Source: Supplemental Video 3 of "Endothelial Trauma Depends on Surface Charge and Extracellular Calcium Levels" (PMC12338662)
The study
The authors expose endothelial cells to histones, proteins released into blood after severe injury, and test how calcium and membrane surface charge bear on the cells' responses. They film live cells and compare histones with ionomycin, an ionophore used to load cells with calcium.

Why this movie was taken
It is the ionomycin recording, paired with a histone recording. Cultured human endothelial cells (EA.hy926 by the methods) are labelled with FM1-43 (2 µM), a dye that fluoresces when inserted in lipid bilayers and does not normally cross an intact plasma membrane. Ionomycin is given at 10 µM in buffered saline; external calcium is not stated for this movie. One field is shown as a tilted, perspective view. Colour runs from dark blue to pale green; no key is given, but it probably represents dye intensity. The methods give 2D recording at 1 frame per second for 40 min, while the text mentions 60 min; the caption says 25x speed. No clock or scale bar is visible in the first and last frames, and exactly when ionomycin was added is not given.

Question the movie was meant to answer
How do the membranes of endothelial cells, and the distribution of the membrane dye, change over time during ionomycin exposure, and how alike are the cells across the field?

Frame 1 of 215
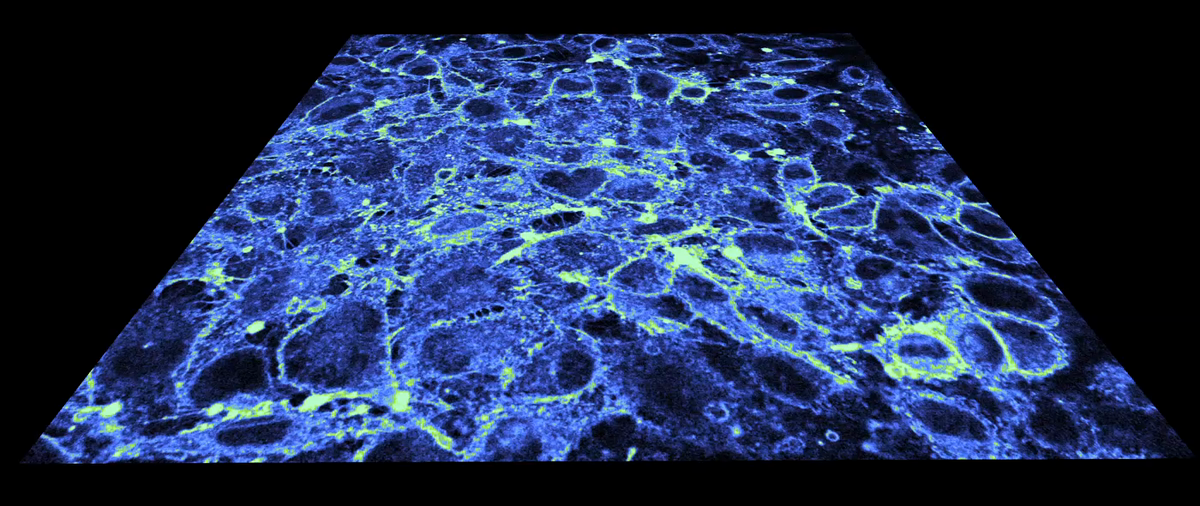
These human endothelial cells form a crowded, nearly continuous sheet, the culture counterpart of the vessel lining that separates blood from tissue. FM1-43 inserts into the outer leaflet of the plasma membrane and normally reaches internal membranes by endocytosis or through a damaged surface, although in sensory neurons it also permeates some open cation channels (PMC1779769). Ionomycin will carry calcium across membranes. In other cells, a large calcium rise drives actomyosin contraction, exocytosis and lipid scrambling, which moves negatively charged phosphatidylserine outward. Because FM1-43 is cationic, brighter membranes could therefore mean more membrane, altered surface charge or dye entry.

At this point cell borders and folded or overlapping membranes label most strongly, and most cell bodies are only weakly mottled. Many dark ovals are nuclei, but in the weakest cells the nucleus cannot be told from unlabelled cytoplasm around it. Thin membrane strands span small gaps between some neighbours, suggesting that adhesions hold where cells have pulled slightly apart. The sheet is already uneven: a few cells have thick, intense rims, and scattered bright clumps and small rings may be membrane folds, debris or vesicles. Since the time of ionomycin addition is unknown, this is a starting reference, not a proven resting state.

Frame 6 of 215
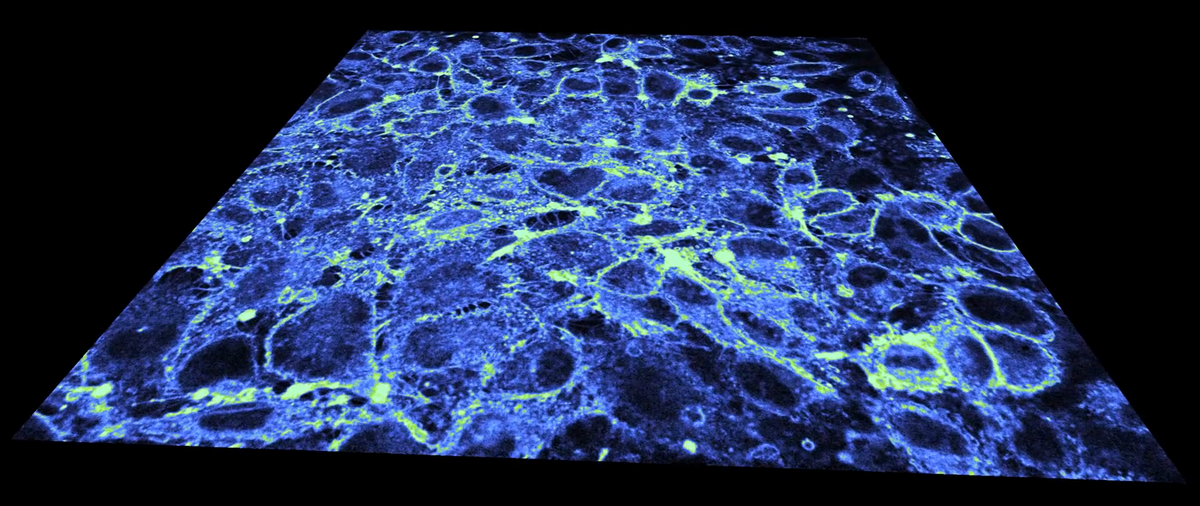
The endothelial cells hold their shapes and contacts while FM1-43 labelling begins to creep up, by about 3% across the sheet. The gain is faint and spread over borders and cell bodies alike, so it would be hard to notice by eye and matters only if it continues. The whole field shifts together because the rendered view is rotating, so this is not migration or contraction. The small gaps are no wider and the same strands bridge them, giving no sign of a calcium-driven pull on the junctions.

The few cells with intense rims and the scattered bright clumps persist, so these differences were present from the start. Ionomycin can raise calcium within seconds in other cells, and in Jurkat T cells it doubles surface membrane and sharply increases FM-dye binding within about 20 s (PMC6345885). Nothing that abrupt happens here. A slow start could be dye still loading, or membrane turnover beginning.

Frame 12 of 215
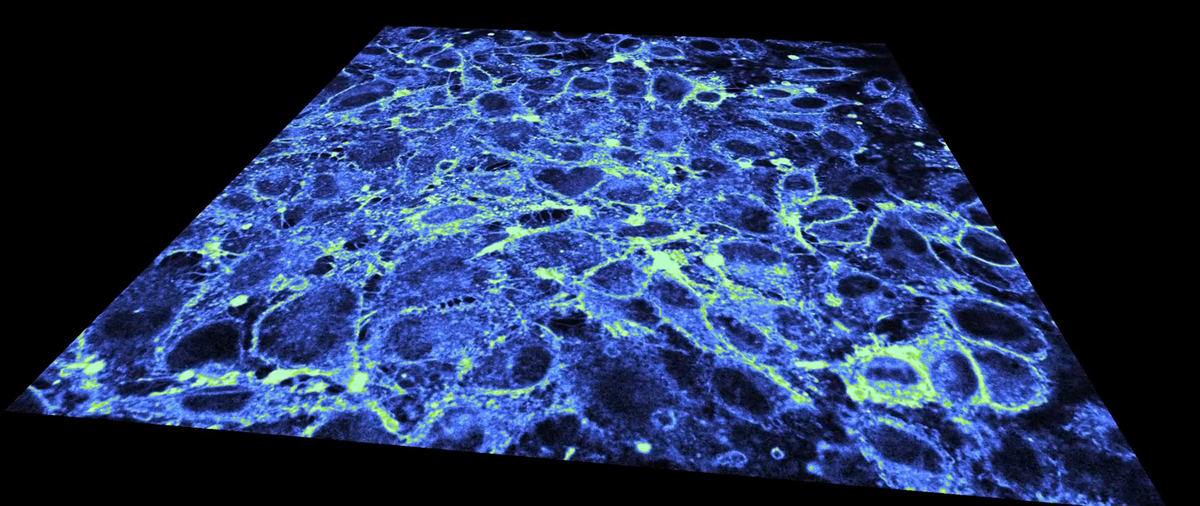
The endothelial cells go on gaining FM1-43 label slowly, now about 6% above the start when averaged over the sheet, while their outlines stay put. Weakly labelled cell bodies brighten as well as borders, and the gain is spread over nearly the whole field, so this looks like a shared, gradual process and not a reaction starting in a few cells. Dye still equilibrating with surface membrane, continuing endocytosis or a modest rise in dye binding could each produce it.

The thin strands across the small gaps neither stretch nor snap, so neighbours are not visibly pulling apart. The bright clumps and small rings keep their places relative to nearby cells. Free debris would probably drift, so many are likely attached membrane folds, vesicles or material stuck to the surface. The intensely rimmed cells do not pass their labelling to neighbours.

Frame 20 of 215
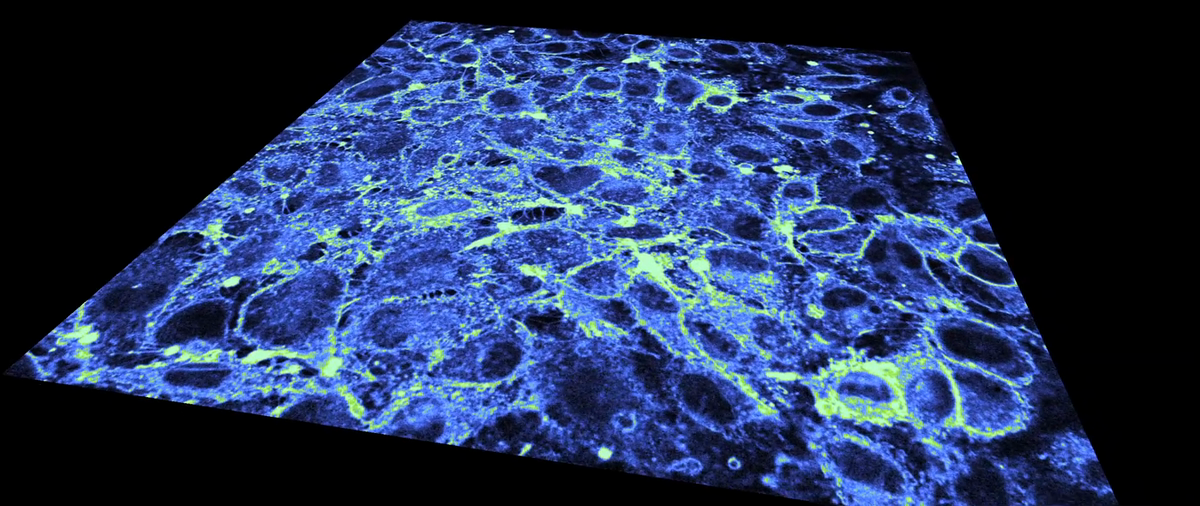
The endothelial cells keep taking on FM1-43, so the sheet averages about 11% above its starting label. The rise is clearest inside cells: the body of one cell in mid-sheet and the membrane-dense area behind the large cells near the closest corner brighten, while the strongest borders are already near the top of the display range and can show little more. FM1-43 is therefore not at equilibrium with the membranes it can reach.

The junctions do not visibly respond. Near the closest corner a narrow cleft between two large cells keeps its width, and the fine strands beside it persist, behaving like anchored tethers or retraction fibres rather than filopodia that extend and withdraw. No blebs or swollen cells appear. Endocytosis, slow dye loading and mild leakage remain possible causes, and the dye does not report calcium itself.

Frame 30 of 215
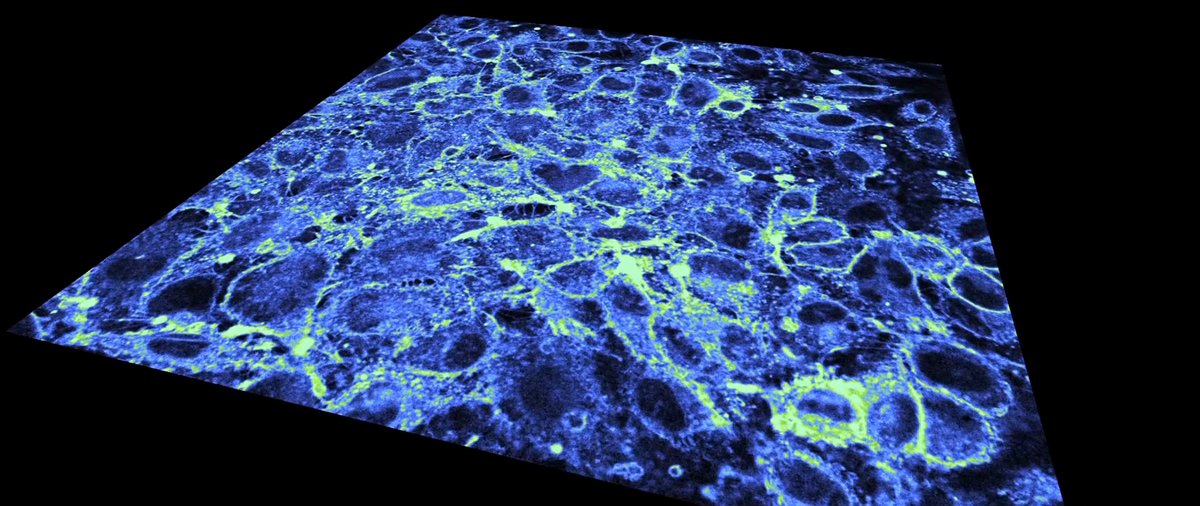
The endothelial sheet goes on accumulating FM1-43, now averaging about 15% above the start, and the gain is becoming uneven. An oblique cell margin in mid-sheet, where two cells probably overlap, brightens faster than its surroundings, and the cytoplasm of the nearby cell with a strongly labelled rim around its nucleus thickens with label. Cells near the front edge and the membrane-dense area near the closest corner also rise. Some cells are therefore reaching more membrane, or taking in dye faster, than their neighbours.

Cell outlines hold. The cleft near the closest corner keeps its width and strands, the fleck and the thin labelled line stay over their two nuclei, and no blebs appear. This slow internal gain without contraction fits ongoing endocytosis or slow leakage better than a sudden expansion of surface membrane, but it does not identify the cause.

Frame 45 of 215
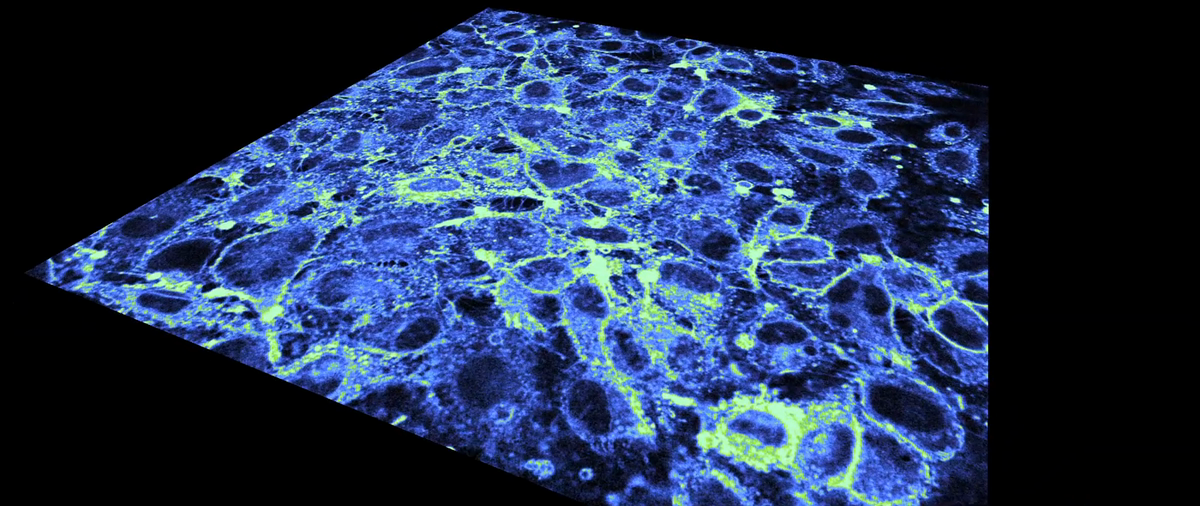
FM1-43 keeps building up inside the endothelial cells. The mid-sheet cell now has a strongly labelled zone around its nucleus, the bright pair and a cell at the front edge gain dense perinuclear puncta, and the oblique margin in mid-sheet stands out more. The average over the whole sheet hardly moves, because the steeper viewing angle softens fine detail, but these cell bodies each brighten by several per cent.

Label that gathers around nuclei while cell outlines stay fixed points to internal membranes, probably endosomes moving inward and perhaps endoplasmic reticulum, more than to extra label on the surface. The large cells beside the cleft keep their contacts, and no blebs appear. Far-corner cells remain dim, so dye uptake is not equally fast everywhere. The strongly labelled cells at the start are among those gaining, perhaps because they turn over more membrane or have slightly leakier surfaces.

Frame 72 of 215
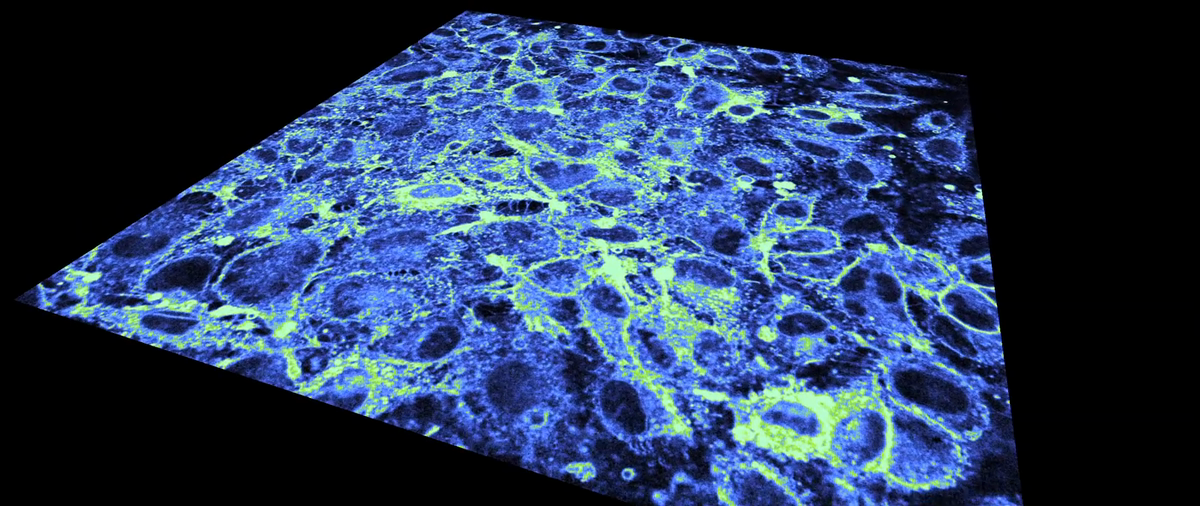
The endothelial cells take up FM1-43 faster over this interval than over any comparable stretch so far: average label climbs from about 15% to almost 30% above the start. The view swings back through an earlier angle, so this is not an effect of perspective. Cell bodies fill with puncta, the mid-sheet cell is now intensely labelled around its nucleus, and several cells near the front edge and toward the back brighten alongside it. Borders therefore stand out less from the cytoplasm.

Label over some nuclei also rises, strongly in the mid-sheet cell and in one half of the heart-shaped dark area beyond the small gap, which may mean labelled membrane above or below the nucleus or dye reaching the nuclear envelope. Shapes are mostly stable: the cleft keeps its width, and the strands across the gap hold. Elsewhere, calcium influx can trigger massive endocytosis (PMC3839537), and that or slow leakage would fit an internal gain, but calcium is not measured here.

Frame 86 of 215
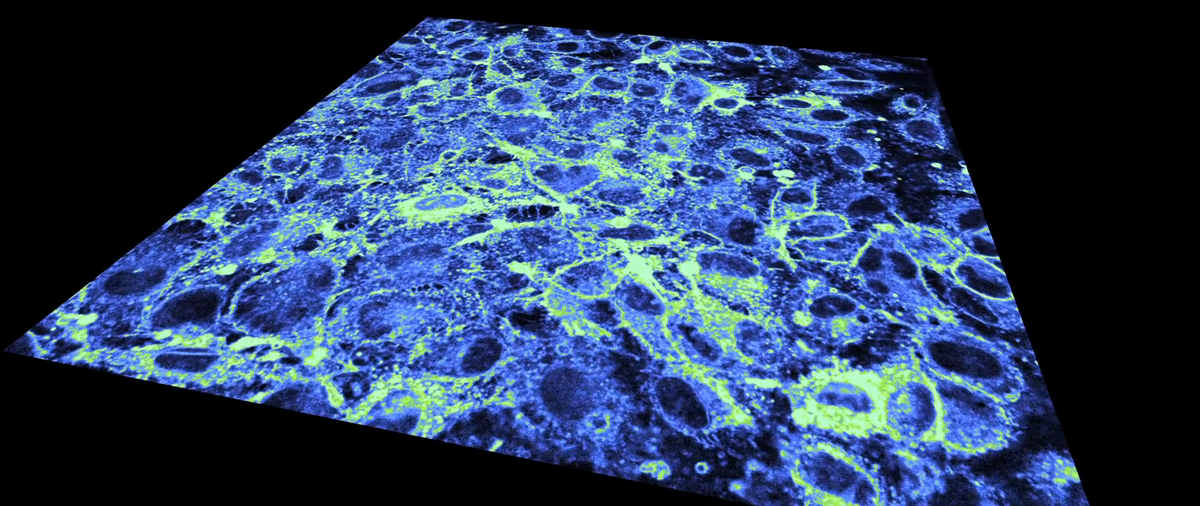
FM1-43 continues to collect inside the endothelial cells, which average about 32% above their starting label. The gain now helps to define anatomy. Beside the cleft, what looked like one large dark nucleus is mostly weakly labelled cytoplasm: as that cytoplasm brightens, a smaller, rounder nucleus emerges within it. A large dim cell at the front edge likewise shows its nucleus. These cells had little internal label at the start and are now catching up.

Contacts are largely stable, with one exception. A row of small dark gaps between two cells near the front is shrinking, as the strands and margins beside them thicken with label. The gaps may be closing as membrane spreads or overlaps across them, or they may be filling with labelled material. The cleft walls keep their contours, and the fleck and line remain over their nuclei. No rounded blebs are evident along the bright pair, whose top margin still carries short finger-like projections.

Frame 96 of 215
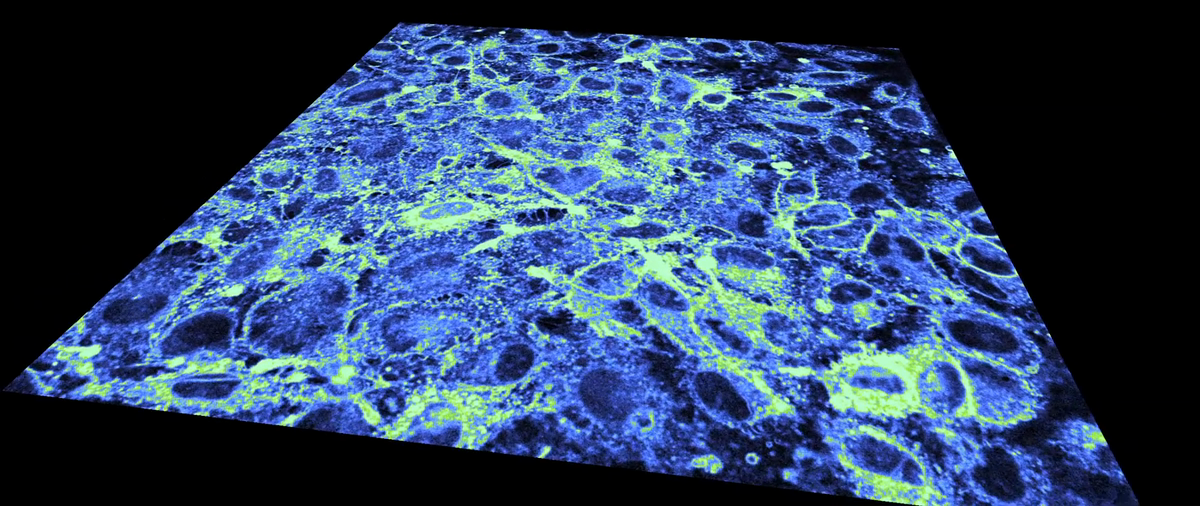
The endothelial cells keep loading with FM1-43, to about 36% above the start. The haze spreading through cell bodies is real dye gain: near the closest corner the cytoplasm around both the fleck-bearing and line-bearing nuclei brightens, and the nucleus beside the cleft is now clearly outlined inside labelled cytoplasm. Toward the back, cells show brighter patches beside their nuclei. Such patches probably mark recycling endosomes or Golgi-associated membranes near the centrosome.

The front-right edge is in view again, and cells there have changed since they left it. The sparsely labelled cell near the bright pair now shows a distinct, indented dark nucleus bounded by labelled cytoplasm, where at the start only a dim area was visible. Its nucleus stays almost unlabelled, so the dye is gathering in cytoplasmic membranes and not spreading freely through the cell. The cleft stays open and its strands hold, so neighbours are not contracting apart.

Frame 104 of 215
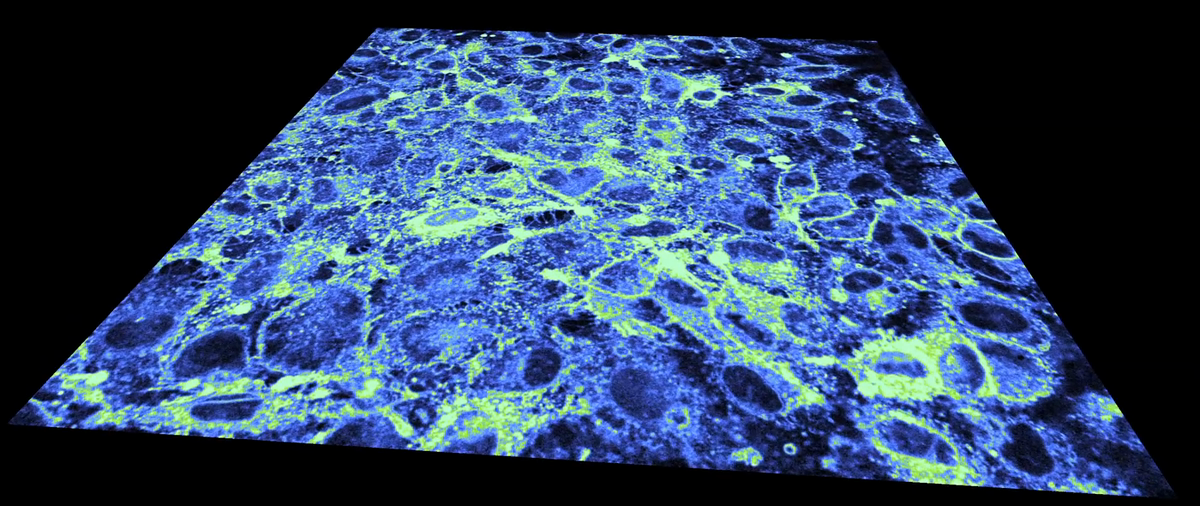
FM1-43 labelling reaches about 39% above the start, and the endothelial cells look increasingly alike in pattern: dense puncta around nuclei in most, with the strongest gains in the mid-sheet cell, the bright pair and a cell at the front edge. The mid-sheet cell is unusual because label over its nucleus has risen almost as much as in its cytoplasm. Its surface may be leakier, or more labelled membrane may lie over the nucleus.

Other nuclei, such as the one beside the cleft and that of the sparsely labelled cell, stay dark, so there is no sheet-wide flooding. Near the front, a few irregular dark spaces with labelled rims have become clear between two cells, possibly small vacuoles or shallow blebs seen in section. The cleft keeps its basal strands and its width, though its interior is less empty than before. The cells are remodelling internal and marginal membranes without pulling their contacts apart.

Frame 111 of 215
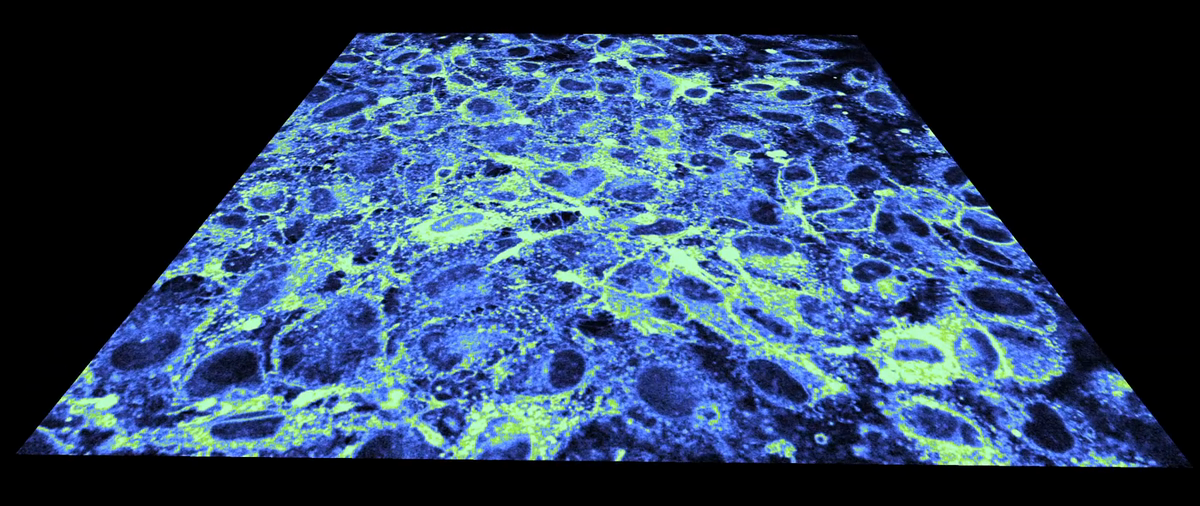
The rise in FM1-43 levels off over these few frames, leaving the endothelial cells near 39% above their starting label. The view is again almost the same as at frame 1, which makes the change plain: a sheet that was drawn mainly by its borders is now filled with puncta, dense around most nuclei. Several of the brightest areas are near the top of the display range, so part of the slowing may be a limit of the display.

The pattern fits dye carried inward by endocytosis. In cochlear hair cells, FM1-43 also traffics toward the nucleus and the endoplasmic reticulum (PMC6538584), and a similar route may contribute here. The cleft, its strands, the fleck and the line persist, and the thick-rimmed pair neither rounds up nor detaches. Nuclei are still dark relative to cytoplasm in most cells, so a general loss of the membrane barrier is unlikely.

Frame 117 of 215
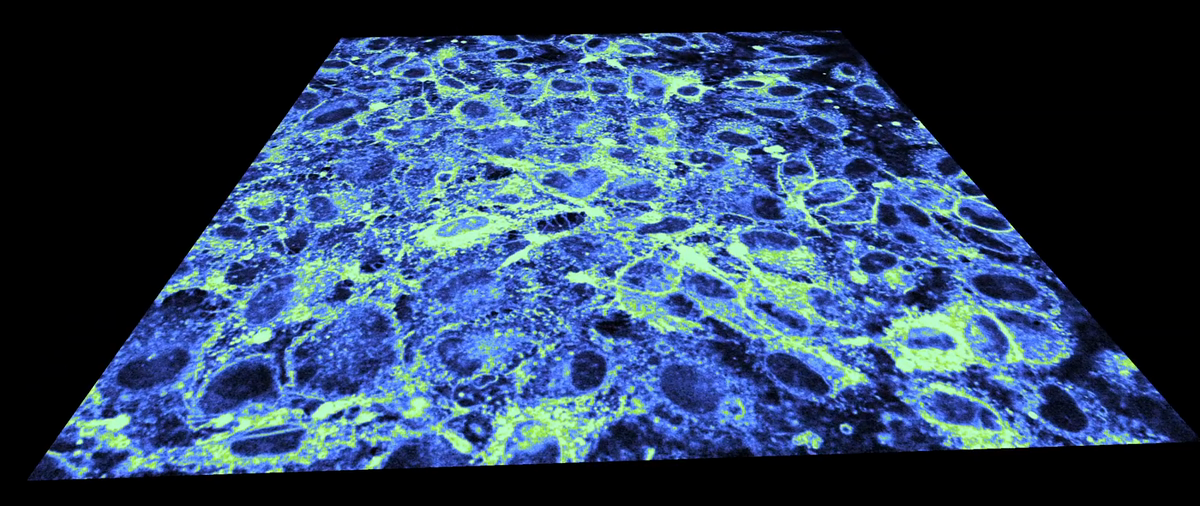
The endothelial cells change little in this short interval, and FM1-43 rises by less than 1%. The dense perinuclear label built up so far stays in place, which suggests that the dye is held in internal membranes and is not cycling straight back out. The brightest cell still has a labelled band across its nucleus, and the cell below it an oblique line. Both probably reflect folded membrane over the nucleus or an infolded nuclear envelope.

The band across the brightest cell's nucleus has just begun to fade slightly while its surrounding cytoplasm remains intense, so this is not a general loss of signal. A fold could be flattening, or the imaged plane could be shifting relative to the cell. Beside the cleft the large cells stay joined. Short finger-like projections still stand along the brightest cell's upper margin, with no clear rounded blebs.

